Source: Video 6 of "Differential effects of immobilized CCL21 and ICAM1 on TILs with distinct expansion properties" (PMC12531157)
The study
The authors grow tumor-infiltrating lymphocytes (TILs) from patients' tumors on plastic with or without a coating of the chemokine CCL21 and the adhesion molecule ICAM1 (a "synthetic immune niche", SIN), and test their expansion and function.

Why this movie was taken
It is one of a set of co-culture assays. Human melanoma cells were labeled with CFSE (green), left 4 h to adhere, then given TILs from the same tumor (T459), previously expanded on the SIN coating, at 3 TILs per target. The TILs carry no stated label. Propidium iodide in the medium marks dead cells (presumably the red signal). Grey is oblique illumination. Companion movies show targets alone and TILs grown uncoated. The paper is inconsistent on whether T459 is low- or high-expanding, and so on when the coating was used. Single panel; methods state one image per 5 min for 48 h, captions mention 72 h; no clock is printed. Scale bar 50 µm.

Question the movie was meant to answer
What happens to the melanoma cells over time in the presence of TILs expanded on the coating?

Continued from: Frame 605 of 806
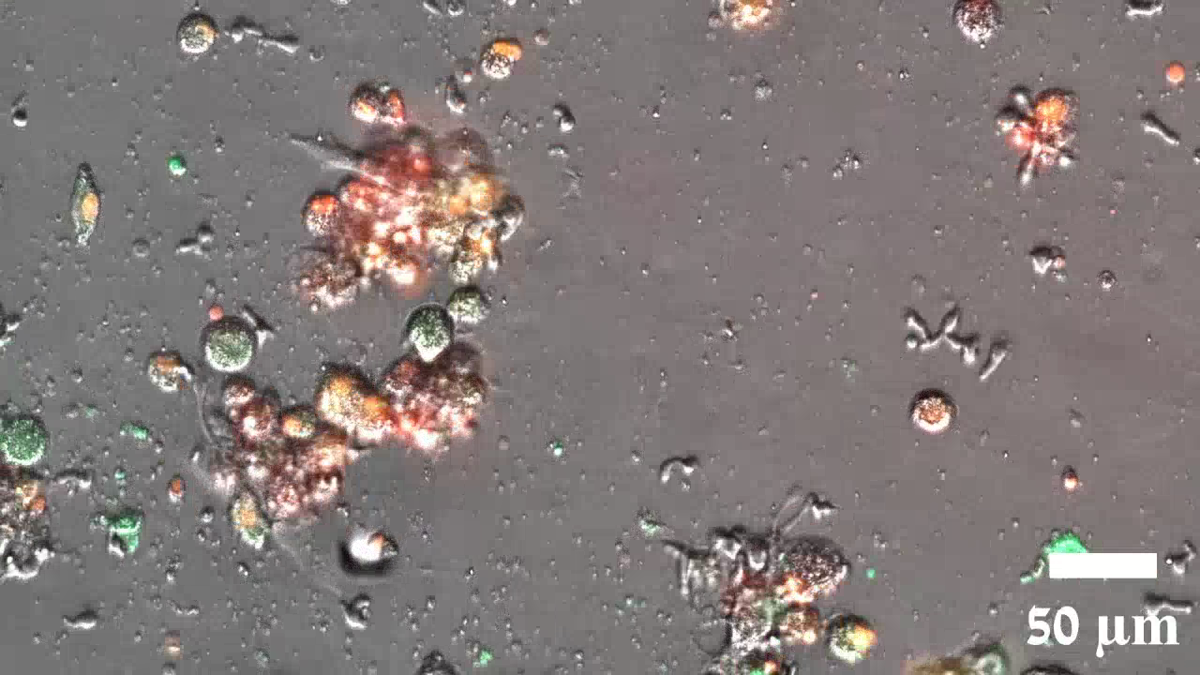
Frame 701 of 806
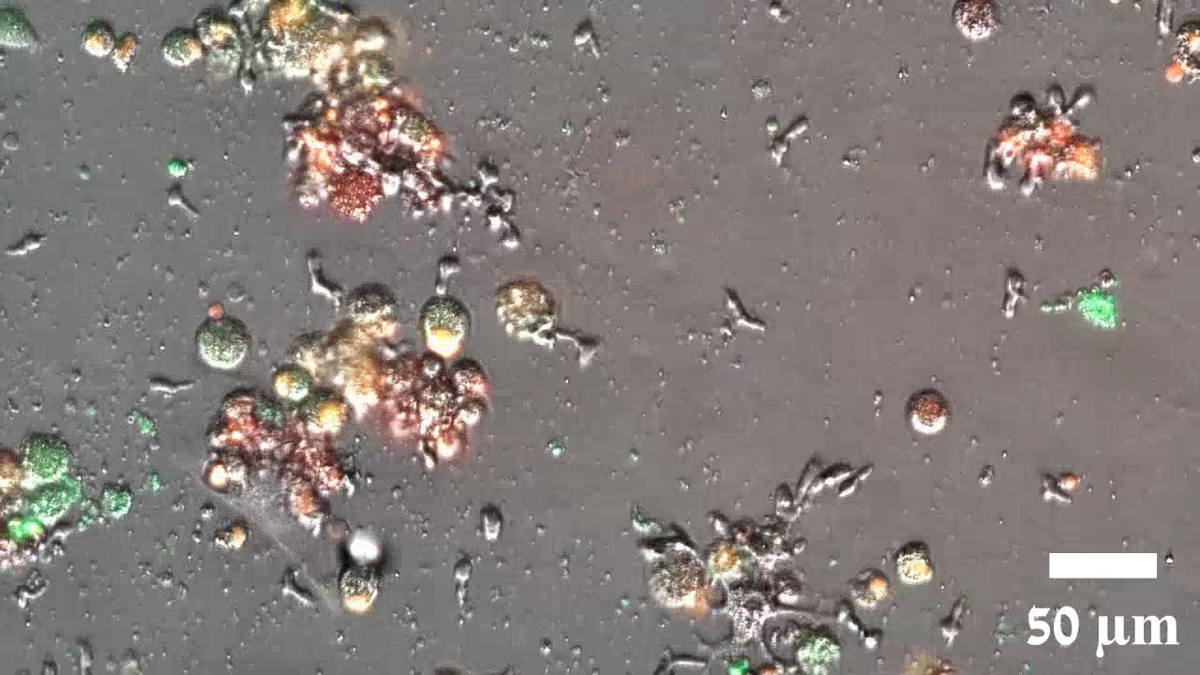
The TILs still kill, though they now mostly handle corpses. The teardrop-shaped melanoma cell on the lower corpses is smooth and dye-free through frame 687 with TIL-like bodies touching it at frames 681–685; by frame 689 one side carries a bright propidium iodide-positive cap, which stays. Membrane failure within about 10 minutes of a dye-free frame, without prior blebbing, resembles the earlier lysis of the smooth round cell. TIL killing is plausible, but no synapse is resolved.

The upper mound rotates and drifts as its edges change, and TIL-like chains hang from it by frames 685–701. A ballooned corpse, near-stationary until about frame 669, reaches the mound's side by frame 685 with TIL-like bodies radiating from it, then lies lower with one trailing by frame 701. This again suggests lymphocyte traction.

The slender cell's long, straight process spans the mound and shows at its edge at frames 605–693, so it may still be alive. Beneath the lower chain, the thin, dye-free sheet is exposed again by about frame 645, its straight edge where it lay before; it could be a flattened survivor, probably the first spindle-shaped cell, or its footprint. The tapered crawler leaves the field after frame 637, apparently alive.

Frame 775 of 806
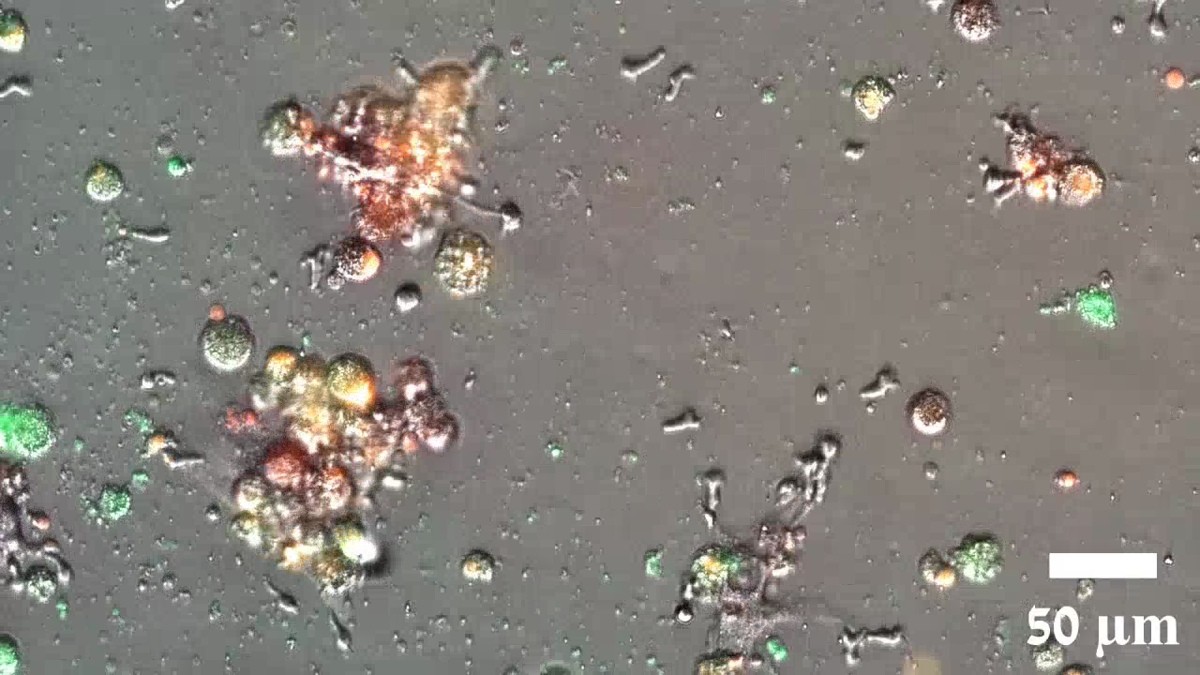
The TILs are still motile, but this stretch is mostly the rearrangement of dead targets, and no fresh killing is clear. The last spread melanoma cell, or its footprint, goes: the thin sheet beneath the lower chain is broad at frame 707, thins to a strand by frames 713–725 with a TIL-like body at its tip, and is almost gone by frame 745. It never stains, so I cannot tell death from detachment.

The teardrop-shaped cell keeps its propidium iodide-positive cap through every change of orientation, so the cap belongs to it; it is a swollen corpse, a pale dome over a condensed body. The granular round CFSE-positive cell, permeable earlier, stays put without staining now, in keeping with an old corpse whose nucleic acid has degraded.

The upper mound keeps rotating and exchanging corpses, and a straight process still crosses it around frames 709–717 and later; it may be the slender cell's, but thin tethers with TIL-like bodies at their tips look similar. The lower groups draw together by frame 775. The lower-right group instead thins, leaving TIL-like chains around a fibrous patch, possibly old matrix or retraction fibres. A lone dead cell and an irregular CFSE-rich remnant stay put, again favouring TIL traction over drift.

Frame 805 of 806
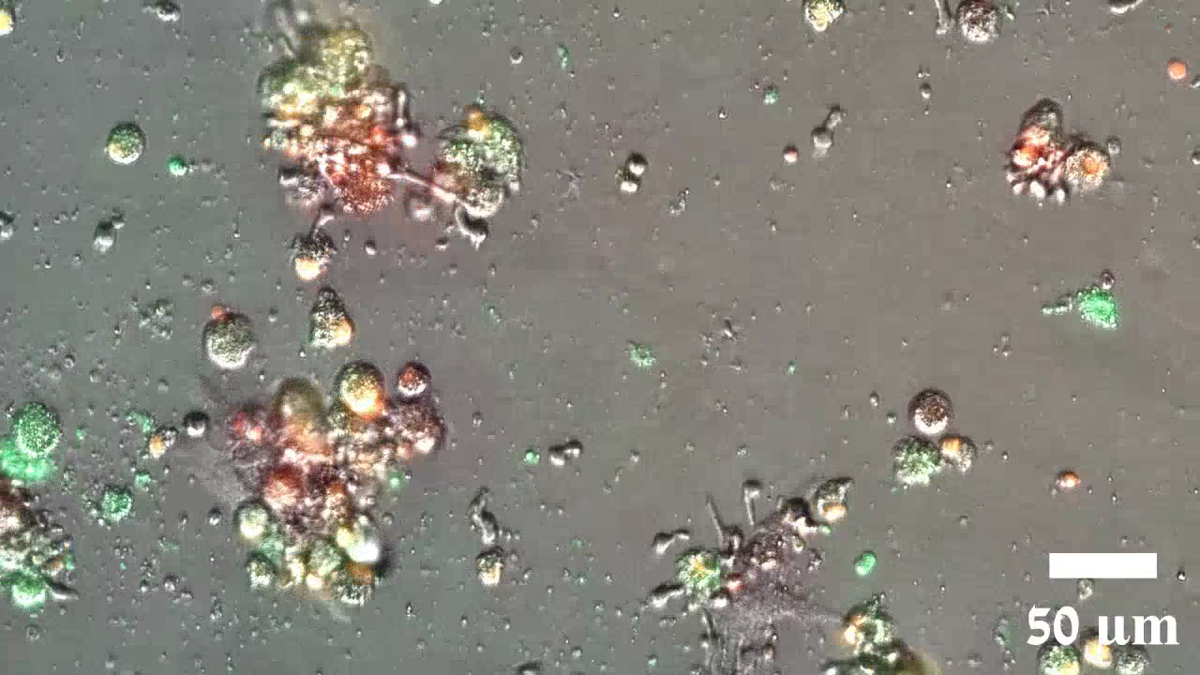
The TILs are still motile at the end of the movie, and they handle a melanoma population that is now almost entirely dead; no spread target remains and no new killing is visible. A corpse capped with propidium iodide, with a TIL-like body attached, sits under the upper mound and is joined by a second by frame 790. The two lie side by side at frame 795, then part: by frame 805 one hangs from the mound by an elongated body while the other nears the lower group. A CFSE-positive pair also moves up against the lone dead cell, which stays put. Selective movement again favours lymphocyte traction over drift. The granular round cell, permeable long before, is unchanged.

Overall, spread melanoma cells were lost progressively, usually by abrupt detachment and blebbing before propidium iodide entry, while a few smooth round cells stained without blebbing. TIL contact makes killing likely, but no synapse was resolved. In the companion movie of targets alone, most cells stay attached and many spread further over the same number of frames, so spontaneous death explains little of the loss here. At the stated interval, 806 frames span about 67 hours, closer to the caption's 72 than to 48.

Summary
TILs crawl among melanoma cells from the same patient. In other work, antigen recognition leads cytotoxic T cells to deliver perforin and granzymes; here neither recognition nor a synapse is resolved. Times assume one frame per 5 min. At the start most targets exclude propidium iodide, and many are still round. By about 12 h (frame 147) some cells have spread while others have blebbed, and several corpses stain. Loss then reaches well-anchored cells: the isolated spindle-shaped pair by about 16 h (frame 197), the giant cell at about 29 h (frames 353–355), the second spindle-shaped cell of the lower chain at about 38 h (frames 461–463) and the thin fan at about 48 h (frames 581–585). Most collapse within 10–20 minutes and bleb before the dye enters, which fits apoptosis followed by secondary necrosis. Two smooth round cells instead stain abruptly without blebbing (frames 399–401 and 687–689). Corpses gather into mounds that motile TILs keep handling. By about 67 h (frame 805) no spread melanoma cell remains.

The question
In the presence of TILs expanded on the coating, the melanoma cells are progressively lost: spread cells detach, bleb and fragment, and most remains become permeable to propidium iodide (compare frames 1, 147, 369, 543 and 805). The targets-alone movie makes a TIL effect likely: over the same number of frames most cells there stay attached and spread, and dye-positive area reaches only about 0.8% of the field, against 4–5% here. TIL killing has its best support at the isolated pair of round targets (frames 25–35 and 63–93), the group beneath the giant cell (frames 225–247), the tapered cell below it (frames 377–417) and the thin fan (frames 573–597), where TIL-like bodies are present before collapse. No synapse is resolved, dead TILs may add dye, and cells cross the field edge. The movie does not show a benefit of the coating: with uncoated TILs dye-positive area ends similar, near 3.8%, although a few attached cells remain. One field each cannot rank them.

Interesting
First, membrane failure lags visible change very unevenly: none in the smooth round cells, about an hour in the thin fan, roughly four in the giant cell's mound, and about 26 h in one cell that blebbed heavily from frame 183 and stained around frame 493, among older corpses. Dye can also fade from corpses (frames 543–575), so counts may err early and late. The spread may reflect different lytic doses or death routes. I am confident of the lag, less so of its cause. A caspase-3/7 reporter alongside propidium iodide, with caspase or perforin inhibition, would test it.

Second, TILs stay attached to dye-positive corpses, some of which travel while a lone corpse stays put (frames 429–457, 549–553, 683–701, 775–805). Failure to detach could slow serial killing. Attachment is fairly clear, traction moderately so. Labelled TILs, tracking, and LFA-1 or ROCK blockade would test both.

Third, some melanoma cells outlast TIL contact: the thin fan narrowed and recovered twice (frames 467–555) before dying. In other solid tumor cells, T cells kill by adding up sublethal hits that decay if widely spaced (PMC8410835), which would fit; non-specific TILs would too, and I am unsure which. Calcium imaging in targets, with MHC class I blockade, could distinguish them.

